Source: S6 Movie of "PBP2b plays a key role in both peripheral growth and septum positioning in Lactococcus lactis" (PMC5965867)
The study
The authors examine how the cell wall synthesis enzyme PBP2b and the cytoskeletal protein FtsZ behave in the ovoid bacterium L. lactis, during normal growth and in filaments, using fluorescent fusions, mutants and β-lactam antibiotics.

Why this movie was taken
L. lactis NZ3900 carrying plasmid pGIBLD031, which expresses FtsZ fused to the yellow fluorescent protein Venus from a nisin-inducible promoter, was grown with methicillin (1 µg/ml) to make filaments. Filaments were then moved to methicillin-free agar pads and followed by time-lapse. This is the epifluorescence channel only: yellow is FtsZ-Venus, and the cell outline is not shown. The matching phase-contrast movie appears to be S5. Single panel; no clock or scale bar is visible in the frames supplied. The methods give one picture every 10 min for 90–120 min for FtsZ-Venus time-lapses, but whether this applies here is unsure. The file has 195 frames, of which only about 22 are distinct.

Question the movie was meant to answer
Where is FtsZ in a filament after methicillin is removed, and does its distribution change over time?

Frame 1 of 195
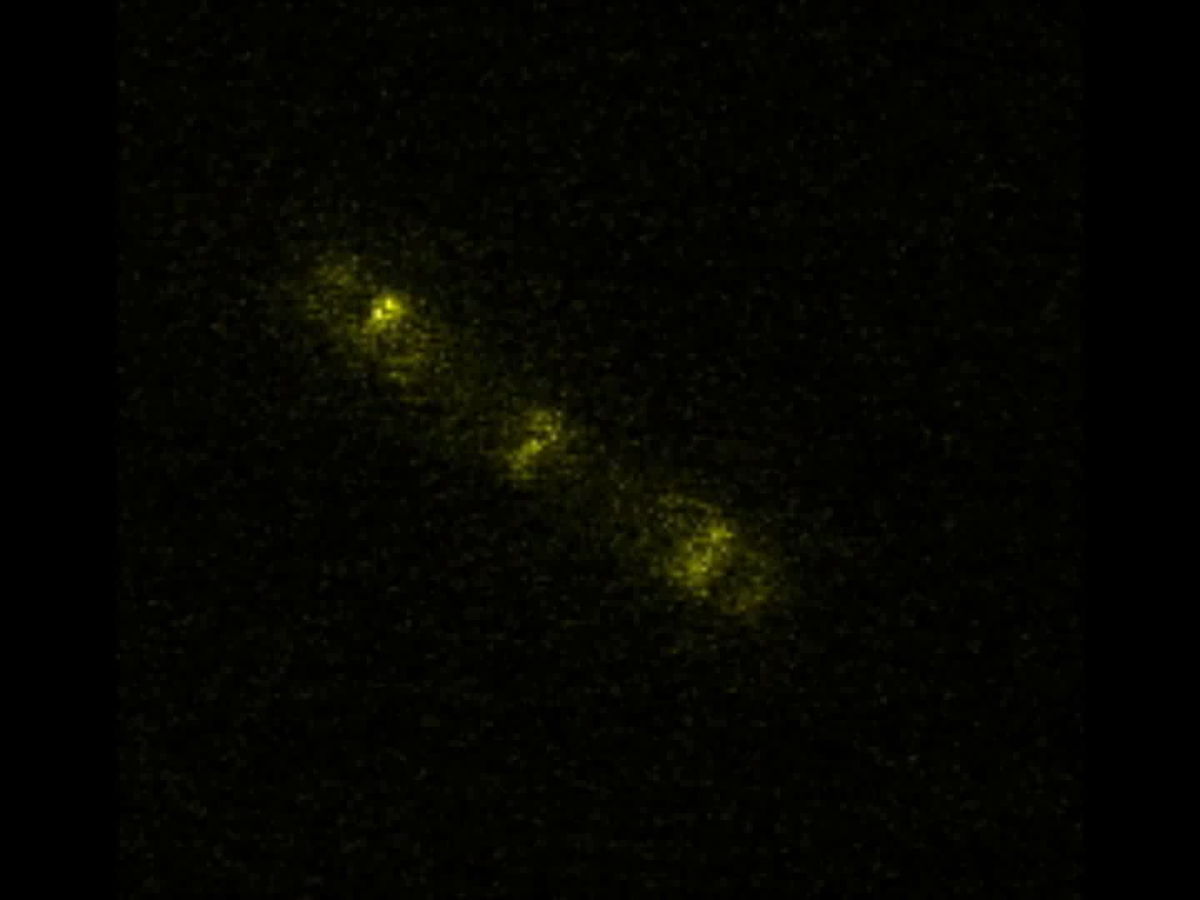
This appears to be a single Lactococcus lactis filament, just moved off methicillin and reported only by its FtsZ-Venus. FtsZ, a tubulin-like GTPase, polymerises under the membrane into a ring at the division site and recruits the wall-synthesis machinery. In an untreated ovoid cell, that ring normally guides both a short phase of sidewall elongation and the ingrowth of the septum. Methicillin acylates penicillin-binding transpeptidases; at this low dose it probably hits septal synthesis hardest, so cells lengthen without dividing. The experiment asks where FtsZ sits once that block is lifted, and whether it redistributes.

At the start, the filament already holds FtsZ at separate sites rather than spreading it evenly. Three main accumulations lie along its axis, with weak, probably unassembled FtsZ between them. The middle one forms a band across the filament, as expected of a Z-ring seen edge-on. Those toward the two ends are broader and uneven, one containing a compact focus, so they may be looser assemblies, neighbouring rings not resolved, or rings out of focus. FtsZ positioning therefore seems to have survived the septation block. Without the cell outline, I cannot say whether any site has begun to constrict.

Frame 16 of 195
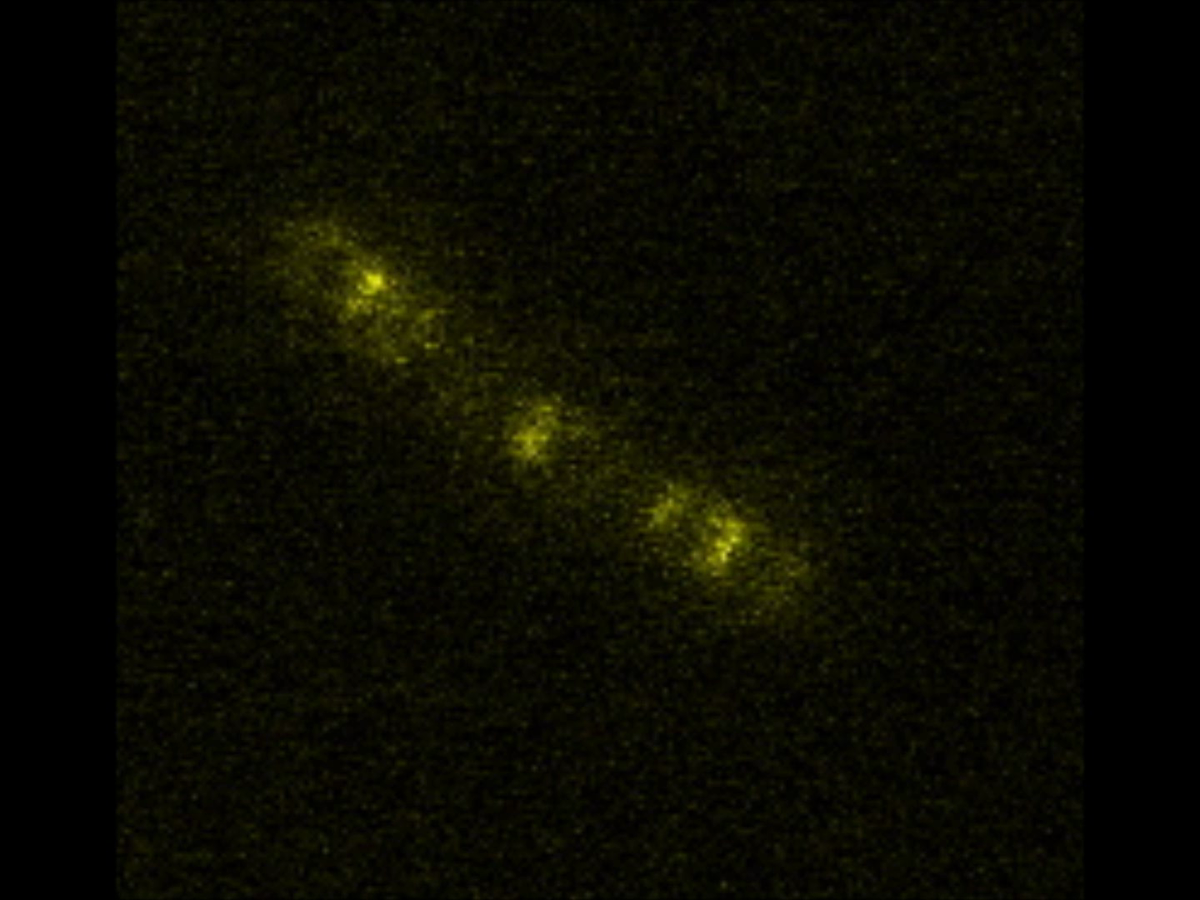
The filament is growing while keeping its FtsZ sites. The accumulations toward both ends have moved away from the middle band, lengthening the span between them by roughly a tenth, so wall is probably being inserted on both sides of it. This fits continued sidewall synthesis, although FtsZ alone cannot show where new wall enters.

FtsZ is also becoming better resolved within one of the end accumulations. A second assembly now stands apart on its inner side, where only a faint arc was visible, and weaker signal persists on its outer side. This supports my earlier suspicion of unresolved neighbouring rings. FtsZ may be loading at new sites flanking an older one, as ovococci do when preparing the next divisions, but a focus change could contribute. The opposite end keeps its compact focus, flanked by diffuse FtsZ. The middle band looks slightly shorter across the filament, too small a change to call constriction. The raised background makes absolute FtsZ levels incomparable.

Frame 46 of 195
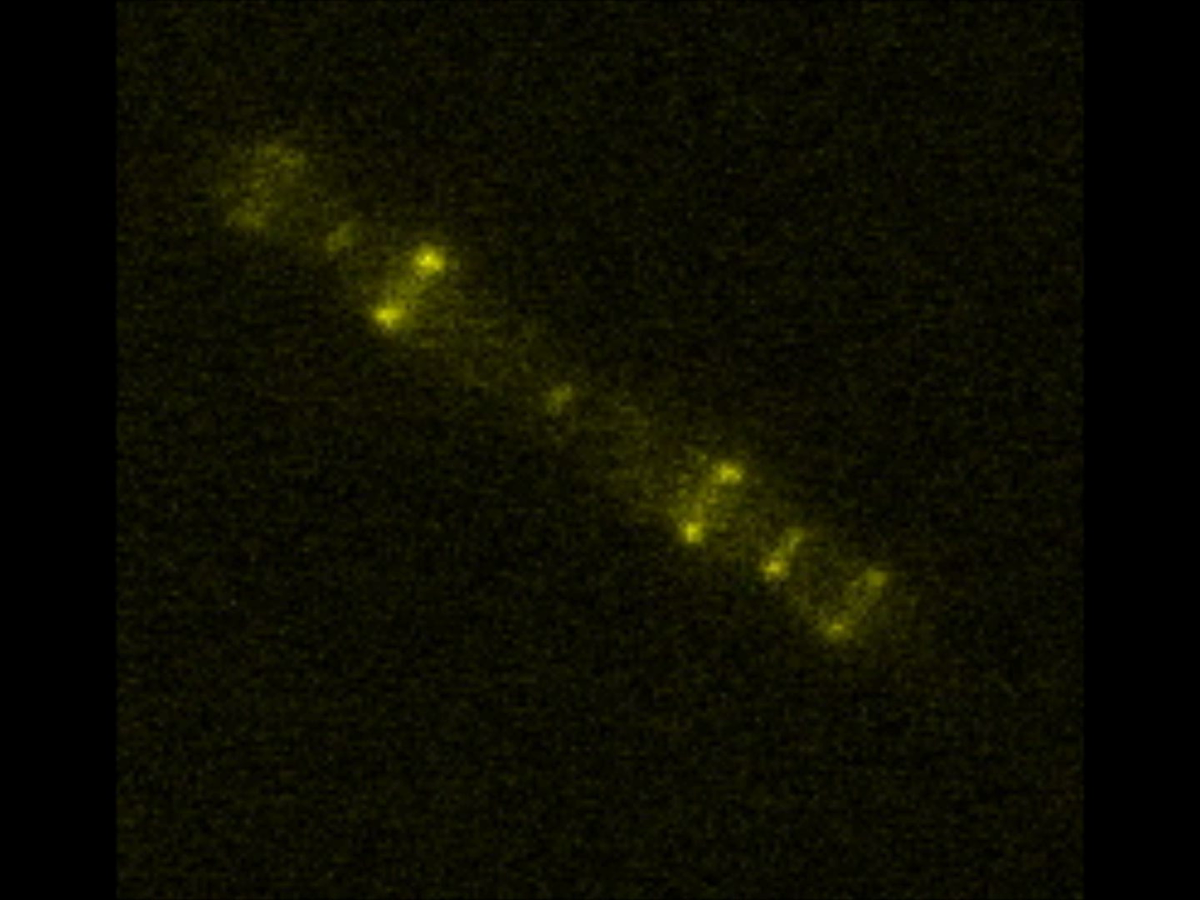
The filament now appears to be resuming division: FtsZ is leaving the three original sites and building new Z-rings beside two of them. The middle band and the older band in one half have each dimmed and shrunk to a small central remnant. The older band in the other half lags, at roughly two-thirds the width of its neighbours. Narrowing toward the axis suggests closing septa, although FtsZ disassembly in place could contribute and separation cannot be judged here.

New assemblies flank both outer old sites, supporting the earlier idea of new neighbouring rings. Three now appear as paired spots joined by a faint bar, as expected of wide rings seen edge-on; the fourth, near one end, remains diffuse. Sharper focus helps, but brightness shifts from old to flanking rings within the same frames, so FtsZ subunits are probably being recycled. The old sites have moved about a quarter farther apart, so wall growth continues alongside this handover.

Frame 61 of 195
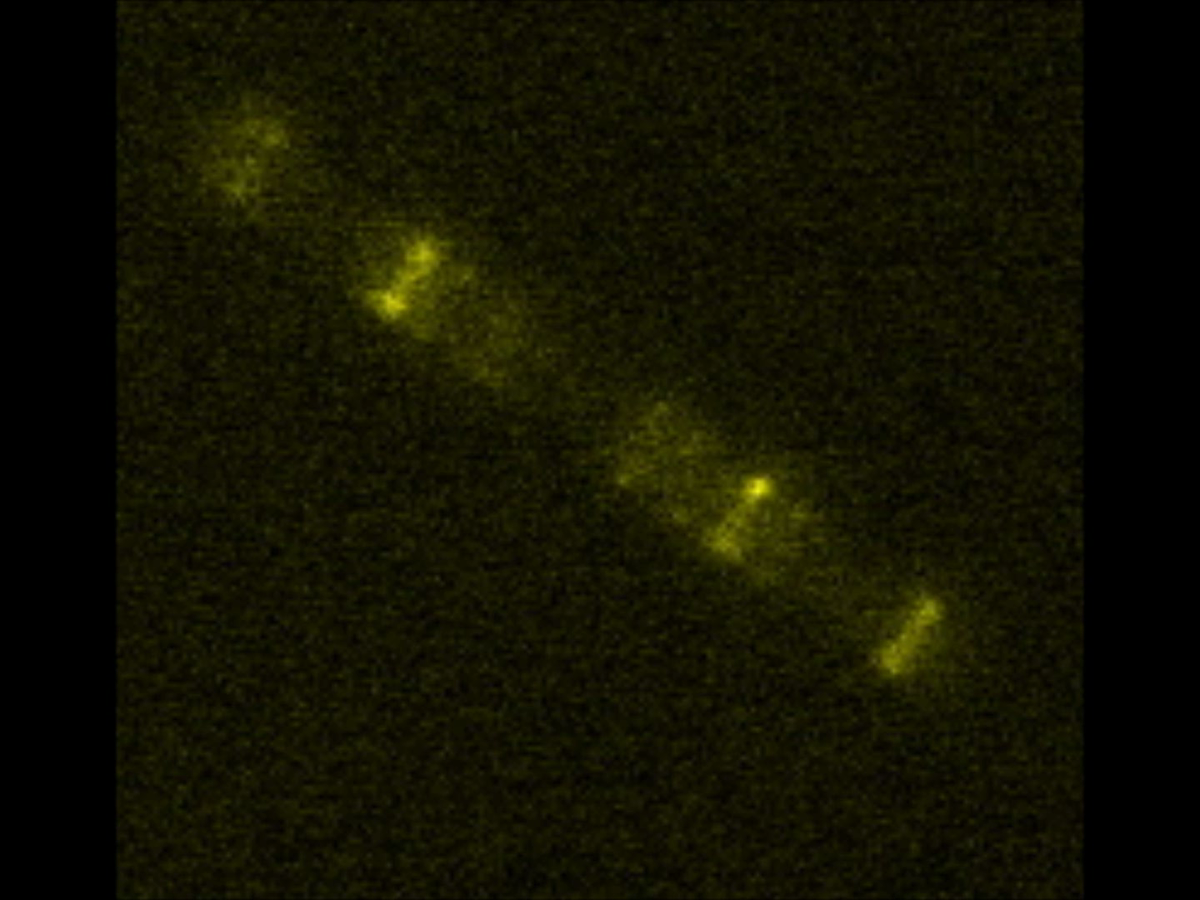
The filament has now completed the FtsZ handover. All three old sites have lost their distinct FtsZ, including the lagging one, and the new rings hold most of it. Loss after earlier narrowing makes septum closure likelier, though fluorescence alone cannot show whether daughters have separated. The middle site is now a dark gap between FtsZ-containing stretches.

The three well-formed rings persist with little change in width, so they are not clearly constricting. Two look more continuous across the cell, perhaps from fuller assembly or slight defocus; the fourth, at one end, remains diffuse.

FtsZ is also gathering in two diffuse patches, roughly equidistant from the vanished middle band, where only faint haze lay before. The inner segments are longer than the outer ones, so these patches may mark additional division sites being loaded, although unassembled cytoplasmic FtsZ would look similar. Distances between rings have grown by about 10–15%, showing that elongation continues.

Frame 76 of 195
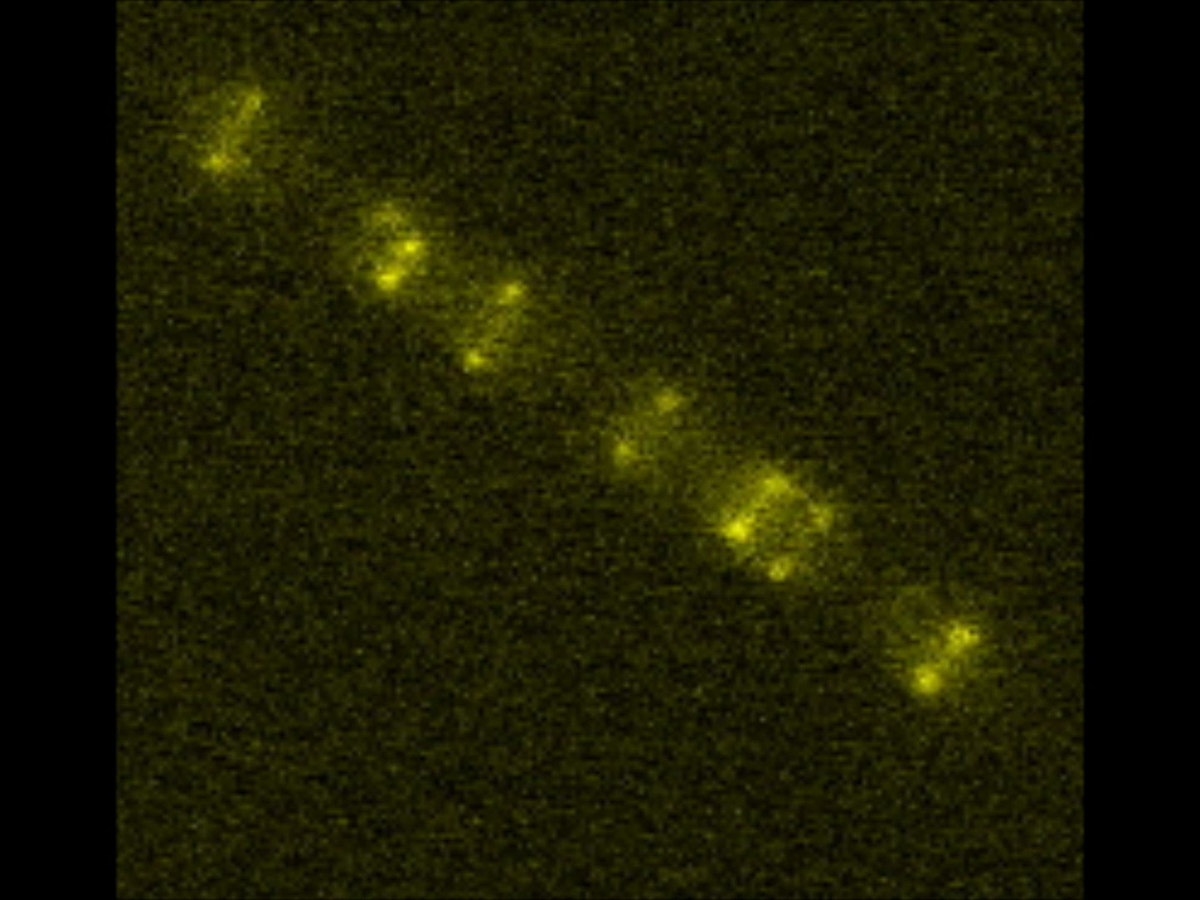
The filament is starting another round of division, with its sites out of step. As suspected, the two diffuse inner patches were sites being loaded: each now shows FtsZ as paired spots spanning the cell, as expected of young Z-rings seen edge-on. The diffuse end site has also formed a full-width ring, so FtsZ loaded there later than at the other outer sites.

Older rings are further along. The one next to that end has narrowed by about a third, the first convincing sign that a handover ring is constricting; its counterpart at the opposite end has narrowed only slightly. FtsZ also forms a faint arc beside the narrowed ring, probably the next site being prepared. The remaining older ring stays wide but now has a second pair of spots on its outer side, where faint FtsZ lay before, so a neighbouring ring is probably assembling.

The outermost rings are about 10% farther apart, so growth continues. The brighter background prevents comparing FtsZ amounts.

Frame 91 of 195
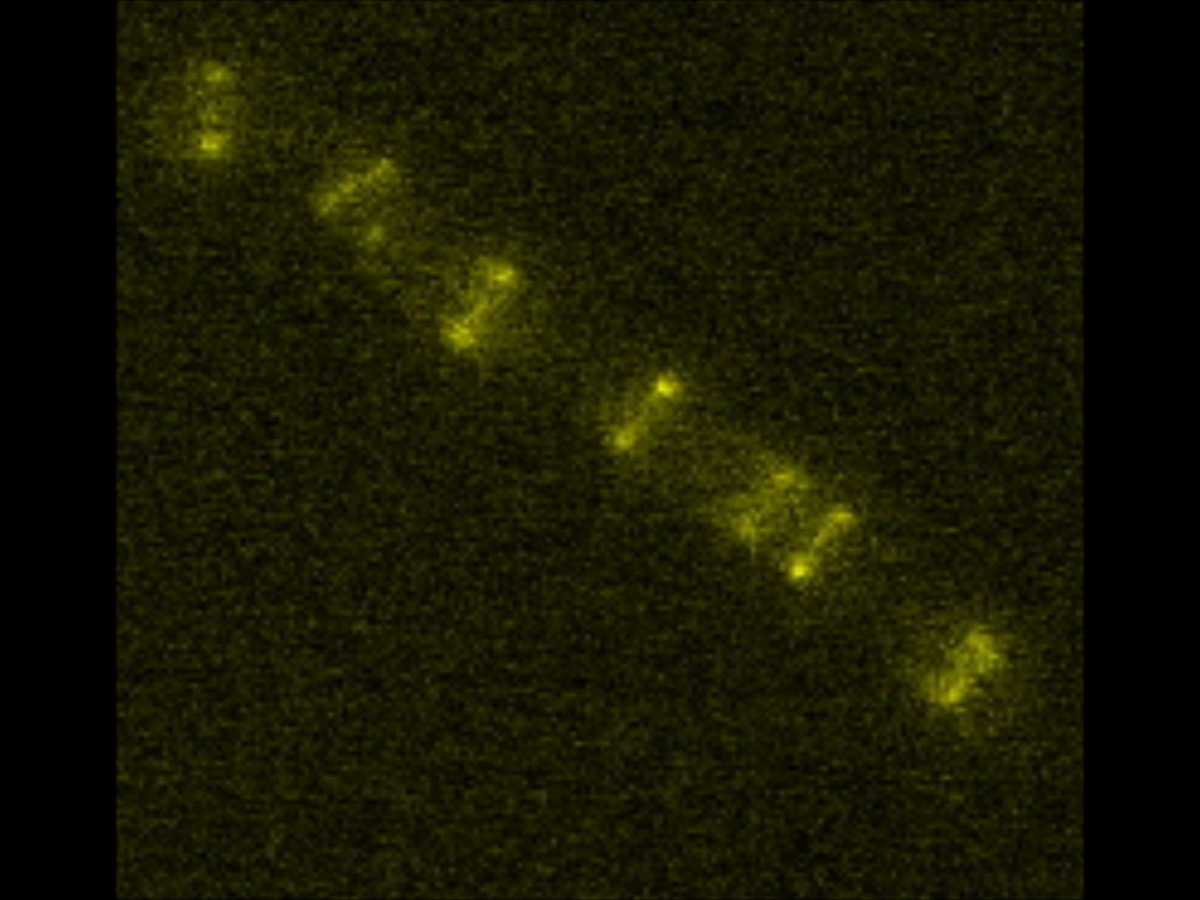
The filament is repeating the FtsZ handover, this time at a daughter-generation site. The ring that had begun constricting near one end has collapsed to a small axial remnant, and its faint neighbouring arc has become a full-width ring. This confirms that the arc was a site being prepared. Closure there does not follow: in the matching phase-contrast movie the cell has only a shallow notch, so FtsZ seems to be leaving before the visible neck has pinched in.

The two inner rings have matured, their paired spots now joined by clear bars at nearly unchanged width, so FtsZ is filling in before constriction. In the other half, the outer of the two adjacent rings has sharpened while its older partner has dimmed and blurred without narrowing; FtsZ may be shifting between them, or the older ring may be tilted or defocused. The end ring beyond has also become broader and diffuse, so its slight earlier narrowing no longer supports constriction.

The outermost rings are about 6% farther apart. At the opposite end, the last two rings have rotated by about 50° relative to each other. The site between them lost its FtsZ by frame 61 and is deeply pinched in phase contrast, so the end daughter is probably swinging there as on a hinge.

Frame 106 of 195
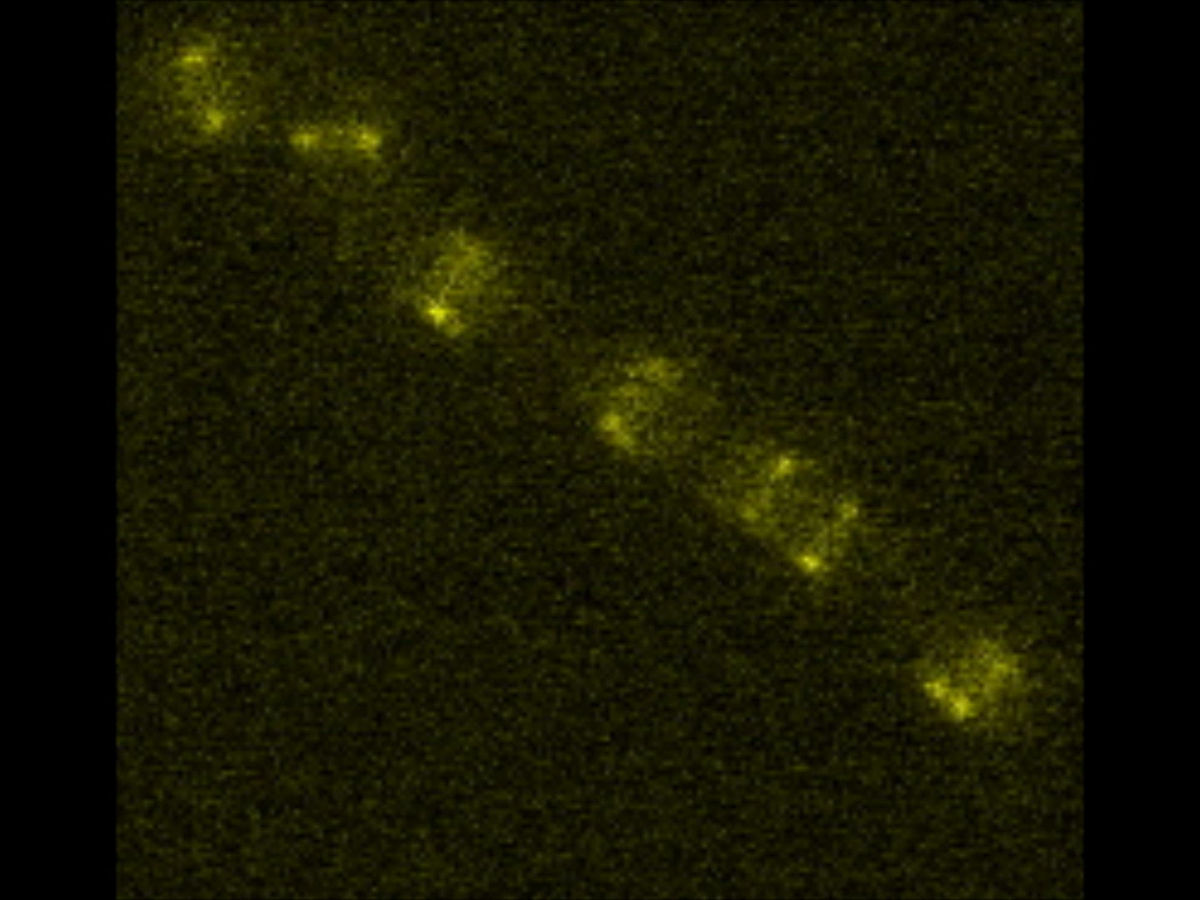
The chain is folding near one end while FtsZ finishes its local handover. The axial remnant has vanished, and its replacement ring has rotated by about 30°. The end ring has turned about 25° the other way, so the two now lie roughly 70° apart. Both rings sit on the same side of the remnant's site, so the angle between them reports the older junction, which lost its FtsZ by frame 61; the end daughter is pivoting there.

The replacement ring has also tilted to about 60° from the inner ring, so the cell is bending at the newly vacated site too. In the matching phase-contrast movie that neck is kinked but still about two-thirds of the cell's width, so FtsZ has left before visible pinching is complete. A septum may already be closed inside, or the half-built wall may simply be buckling under growth.

The two inner rings keep their width but have become broader along the axis and uneven, each with a brighter edge. They may be loosening before FtsZ moves to flanking sites, or tilting out of focus; neither has constricted. In the other half, the newer of the two adjacent rings has also blurred, so the suspected transfer from its older partner is no longer supported. The gap between the inner rings widened by almost 10%, so elongation continues.

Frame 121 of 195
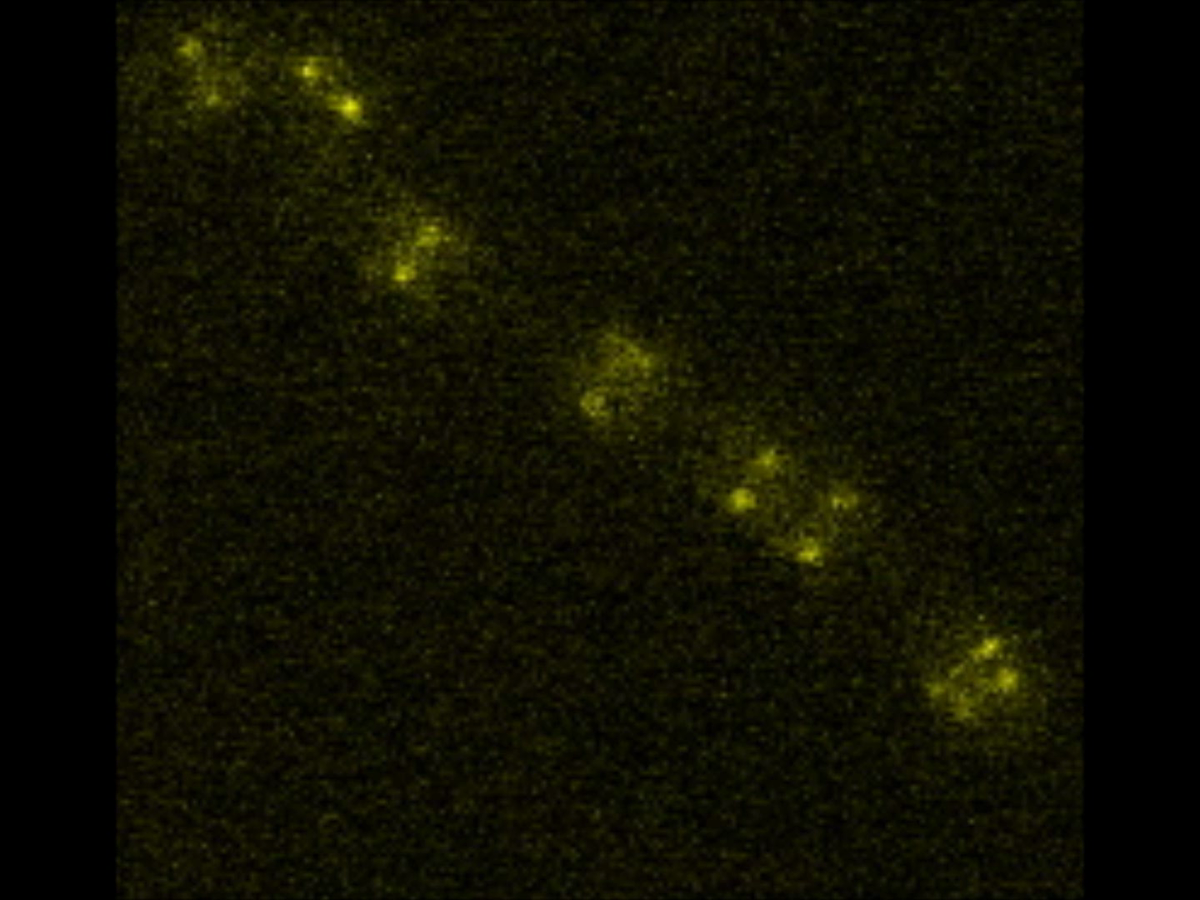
The filament is moving into another round of constriction, still out of step. The inner ring nearer the bent end has drawn in to about two-thirds of its former width and now shows two close spots with haze around them. It is therefore probably constricting rather than merely loosening, as I had suggested. Its counterpart stays wide and diffuse.

In the other half, both adjacent rings have resolved into paired spots. The older is brighter again and roughly a fifth narrower, so its earlier dimming was probably defocus rather than FtsZ transfer, and it too is probably constricting. The broad end assembly beyond now resolves into two closely spaced bands, either a new ring forming beside an older one or one tilted ring.

The replacement ring near the bent end has turned another 40° or so, leaving it roughly parallel to the end ring but nearly crosswise to the inner ring. The fold at the recently vacated site has therefore sharpened. In the matching phase-contrast movie its neck is still about 60% of the cell's width, so the daughters are bending there, but their full independence is not shown. The inner rings are almost 10% farther apart, so elongation continues.

